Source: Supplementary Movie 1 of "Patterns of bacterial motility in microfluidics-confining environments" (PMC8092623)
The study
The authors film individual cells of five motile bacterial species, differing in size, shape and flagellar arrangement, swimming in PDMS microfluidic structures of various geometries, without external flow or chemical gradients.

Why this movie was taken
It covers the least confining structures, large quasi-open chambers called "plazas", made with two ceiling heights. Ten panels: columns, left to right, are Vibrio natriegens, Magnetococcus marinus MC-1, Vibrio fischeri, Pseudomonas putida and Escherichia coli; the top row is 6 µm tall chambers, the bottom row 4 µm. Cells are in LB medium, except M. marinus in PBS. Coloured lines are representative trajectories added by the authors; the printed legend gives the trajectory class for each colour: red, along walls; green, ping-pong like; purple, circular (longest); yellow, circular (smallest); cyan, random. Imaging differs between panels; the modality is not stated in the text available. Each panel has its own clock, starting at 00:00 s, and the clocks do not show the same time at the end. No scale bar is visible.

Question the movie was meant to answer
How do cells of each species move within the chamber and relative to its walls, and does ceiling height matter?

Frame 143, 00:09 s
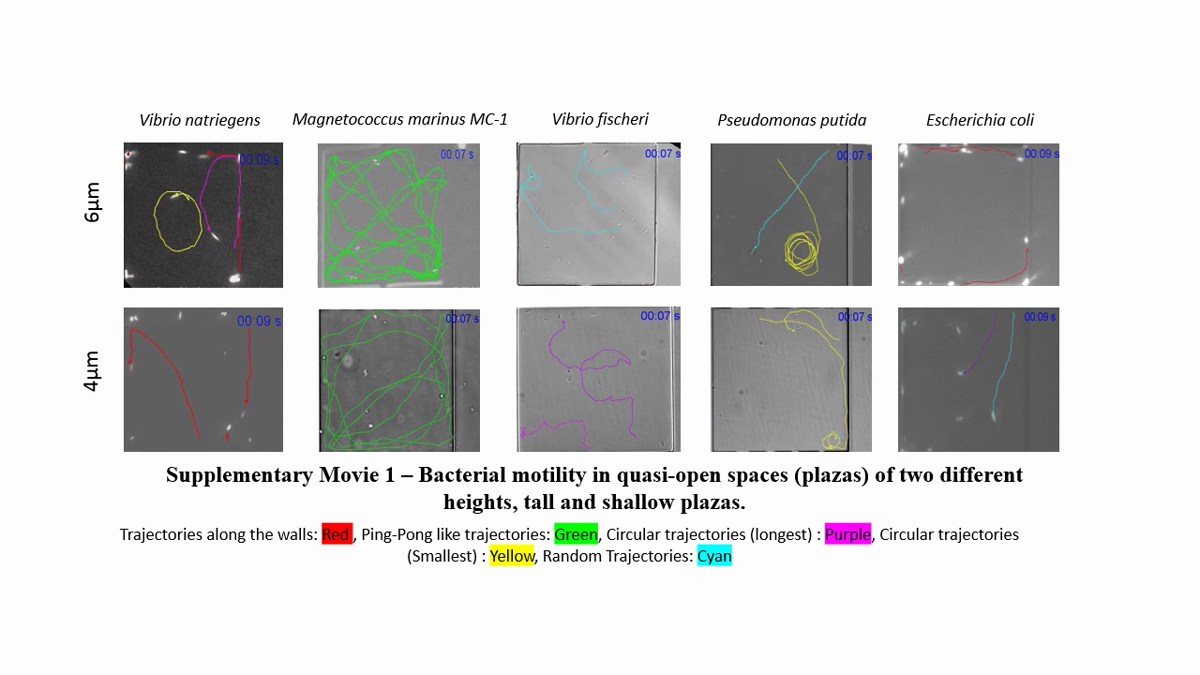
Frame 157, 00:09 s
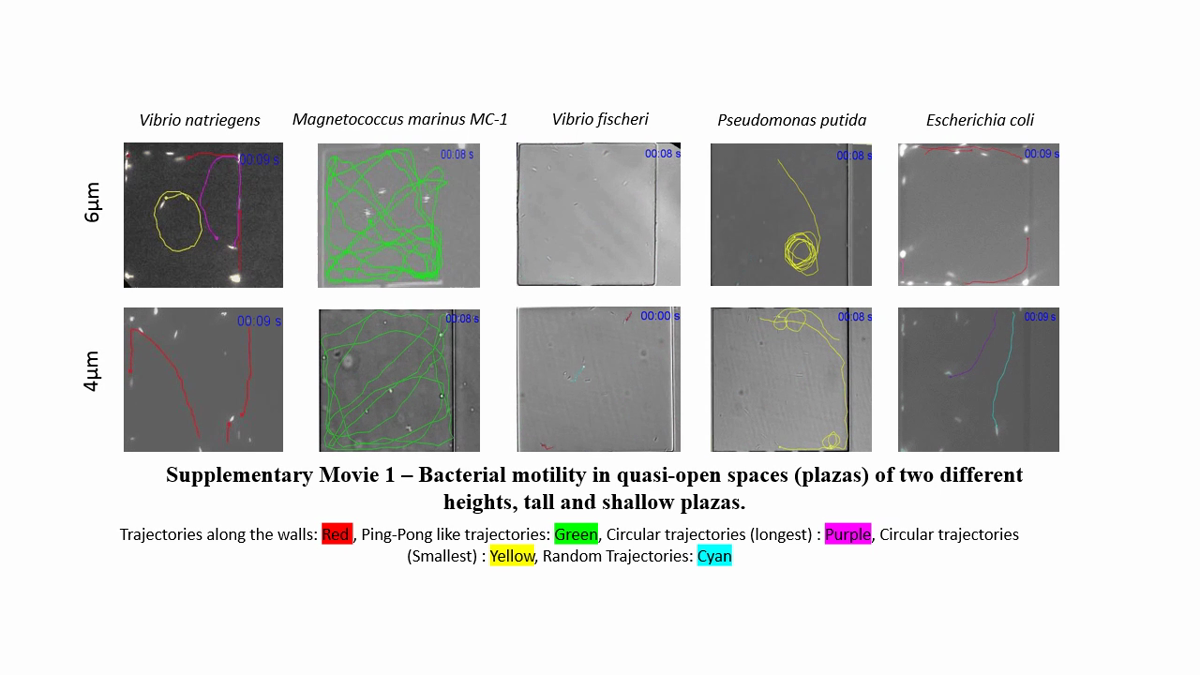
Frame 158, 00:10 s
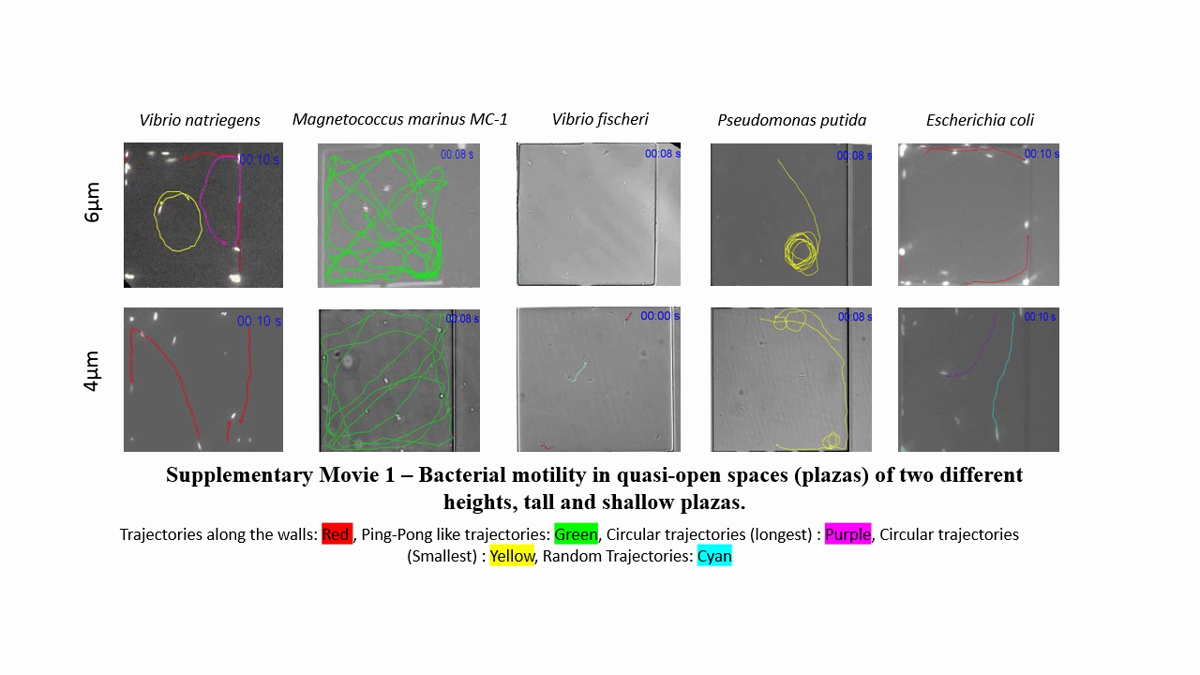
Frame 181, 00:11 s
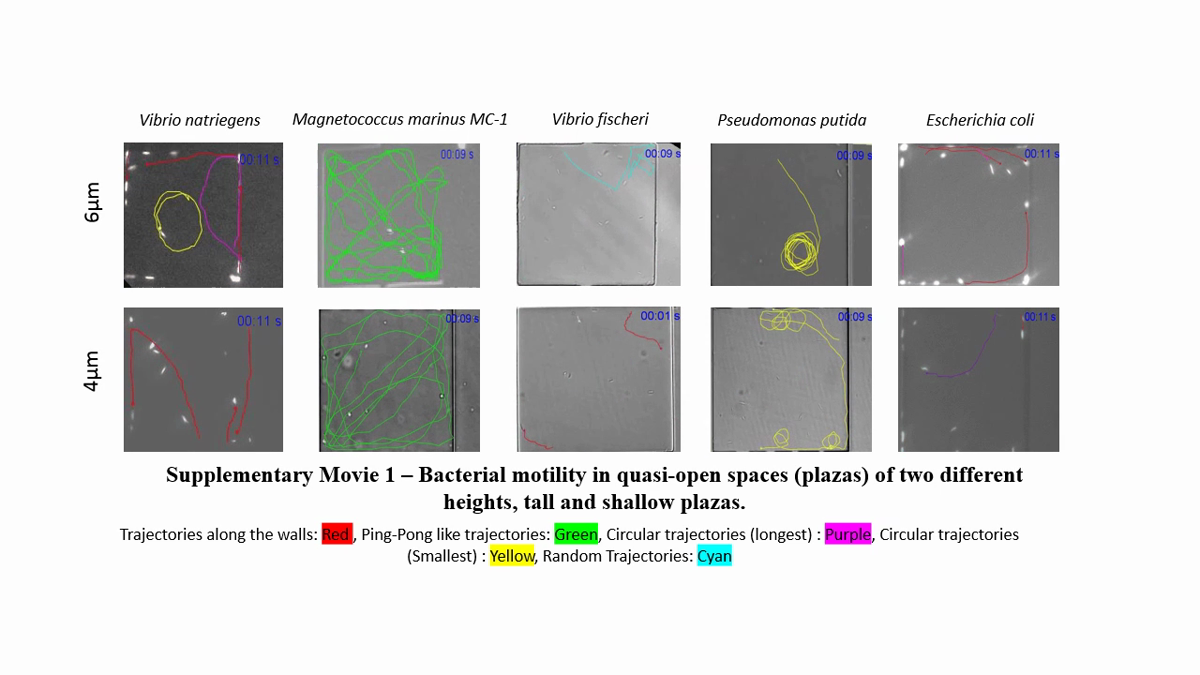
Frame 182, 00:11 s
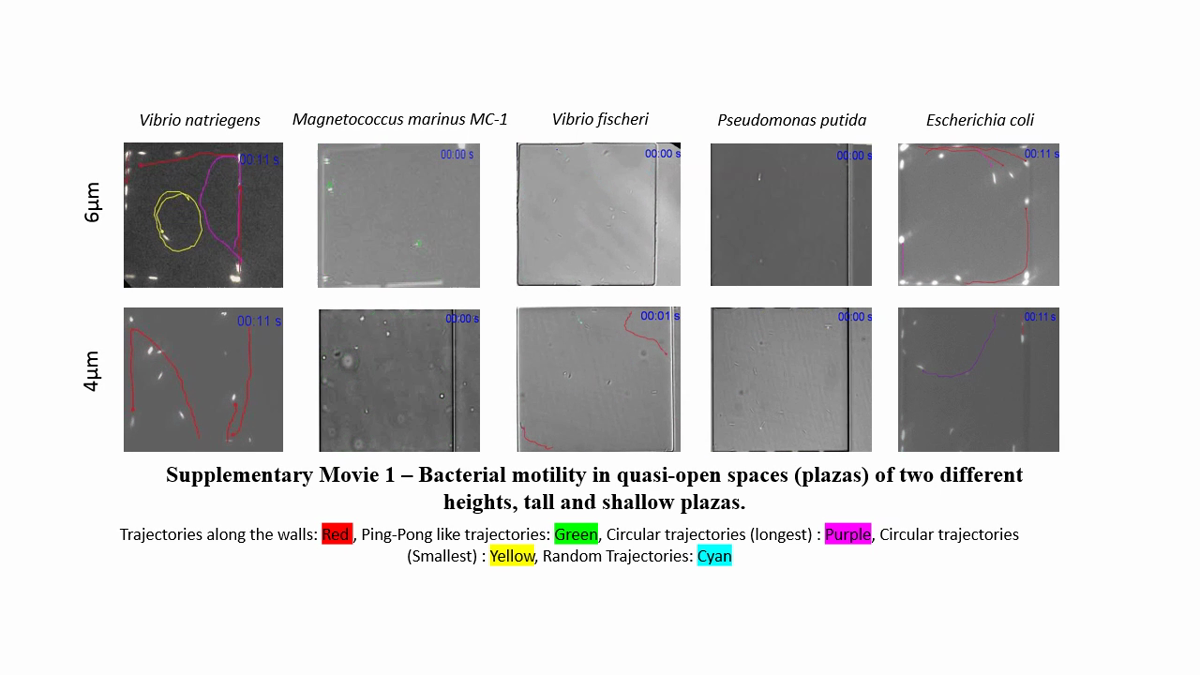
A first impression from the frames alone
M. marinus crossings share a preferred diagonal axis. Seen: from about 5 to 9 s on its own clock, many shallow-chamber tracks lie close to one diagonal, lower left to upper right, forming a bundle of roughly parallel paths. Earlier tracks hug the edges more. The tall chamber also shows repeated crossings from the lower left toward the upper right. The ping-pong label does not explain why one diagonal dominates. Established: this species is magnetotactic and aligns passively with magnetic fields. Inference: a weak ambient field could bias the axis even without imposed gradients. Alternatives are corner-to-corner geometry, with cells leaving a corner along its bisector, or selection of tracks. Geometry alone should favour both diagonals equally.

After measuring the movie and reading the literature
One diagonal, few cells, erased tracks
In one ten-second clip of a shallow chamber, magnetic bacteria made 18 of 22 interior crossings on one diagonal, but seven of the 22 belong to one linked path, counted by linked path the bias is only 6 to 2, and the tall chamber and the paper's own plots use both diagonals.

The claim that Magnetococcus marinus crossings share one preferred diagonal needs three tests: independent cells, repeat chambers, and chip rotation in a cancelled field. The first came out weak, the second against, and the third cannot be run here.

What is seen. In the shallow plaza 18 of 22 interior traverses, tracked whether or not the authors drew them, have the lower-left/upper-right sign (S=0.52, axis 41 degrees). The bias is present before frame 104 (8 of 9) and after (10 of 13), and traffic near the diagonal is balanced, six up and six down. It survives changes of threshold and linking gate.

The traverses are not independent. Linked through the walls they form 8 paths, and one path supplies 7 of the 22, shuttling back and forth. Counted by path the split is 6 to 2 (p=0.29); other linking limits give 8 to 4 or 4 to 2.

The picture exaggerates the effect. Many drawn lines are erased at frames 67 and 114, including a vertical, a near-horizontal and several low-angle tracks. With everything ever drawn restored, the diagonal share of line pixels drops from 85% to 68%, so the impression of early edge tracks followed by a diagonal bundle is partly made by the display.

It does not repeat. The tall plaza gives 17 of 28 (p=0.35); a tighter gate gives S up to 0.39, yet its late drawn tracks lie on the opposite diagonal (axis 143 degrees). Published 6 um trajectories form an X, and 4 um ones criss-cross. The other three movies contain no plazas.

What is untested is the cause. I expected cells to remember their diagonal after a corner, but the data do not show it: 12 of 14 successive shallow crossings repeat, against about 0.70 expected from the bias alone, and 8 of 15 tall ones against 0.52. A toy simulation gives so lopsided a split in 10-12% of one-cell runs but only about 2% or less with two or three cells. Chance in a panel chosen by eye is therefore my favoured reading, not a proven one; a local asymmetry of the chamber is the main rival.

A magnetic axis is not supported. There is no polar drift, and in another species 50 uT barely changed confined paths. Nor is it excluded, since such bacteria can bounce along a field line, and no field or chip orientation was found in the source.

Verdict: a one-panel bias in few cells, sharpened by track erasure. Low interest.

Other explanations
1. Local asymmetry of this chamber (ports, residual flow, light or oxygen gradient), about 25%. For: a majority of paths in this panel, none in the tall one. Against: balanced traffic (6 up, 6 down) speaks against flow. Untested: ports of this panel not resolved.
2. Ambient magnetic bias, about 10%. For: 18 of 22 traverses in one panel; magnetotactic bacteria can bounce back along a field line, so two-way traffic does not exclude it (review). Against: no polar drift (R=0.11); tall plaza 17 of 28; published plots use both diagonals; in round traps with another species 50 uT looked much like zero field, 500 uT gave U-turns. Decisive test (chip rotation, field cancelled) cannot be run here; no field value or chip orientation found in the source.
3. Overlay artefact alone, about 10%. Against: tracking independent of the drawn lines still gives 18 of 22, though green pixels are masked.
4. 'Geometry alone favours both diagonals equally': true of a long-run ensemble in a symmetric square; 8 linked paths in 10 s need not show it.

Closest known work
Nearest opened: PMC9365388 (passages): single magnetotactic bacteria in round microtraps under 0, 50, 500 uT; same question of wall against magnetic torque, different species and shape, controlled field.
PMC8092623 (source, opened): same cells; ping-pong scattering, no axis.
PMC7010408 (passages): MC-1 tracked with Earth's field cancelled, bulk capillary, no square chamber.
PMC7175107 (passages): review; bounce motion along the field axis.
Not opened (abstract openings only): PMC12478192 active billiards; PMC12440351 and PMC12045620 magnetotactic bacteria among obstacles.
Left as new: nothing established; only an unexplained one-panel bias (6 of 8 linked paths).

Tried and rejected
Early crops were misplaced (shallow panel cut; bottom-panel frame differences unusable), corrected from a check. First linking run crashed with too small a gate for about 11.7 px/frame, redone in a check. Late onset rejected: 8 of 9 before frame 104 already. Tall-plaza repeat rejected. Diagonal memory as a demonstrated mechanism rejected: 12 of 14 against 0.70 expected, tall 8 of 15 against 0.52. Specular reflection gives no memory in simulation (0.49). Polar drift not seen (R 0.11 and 0.20, small numbers).

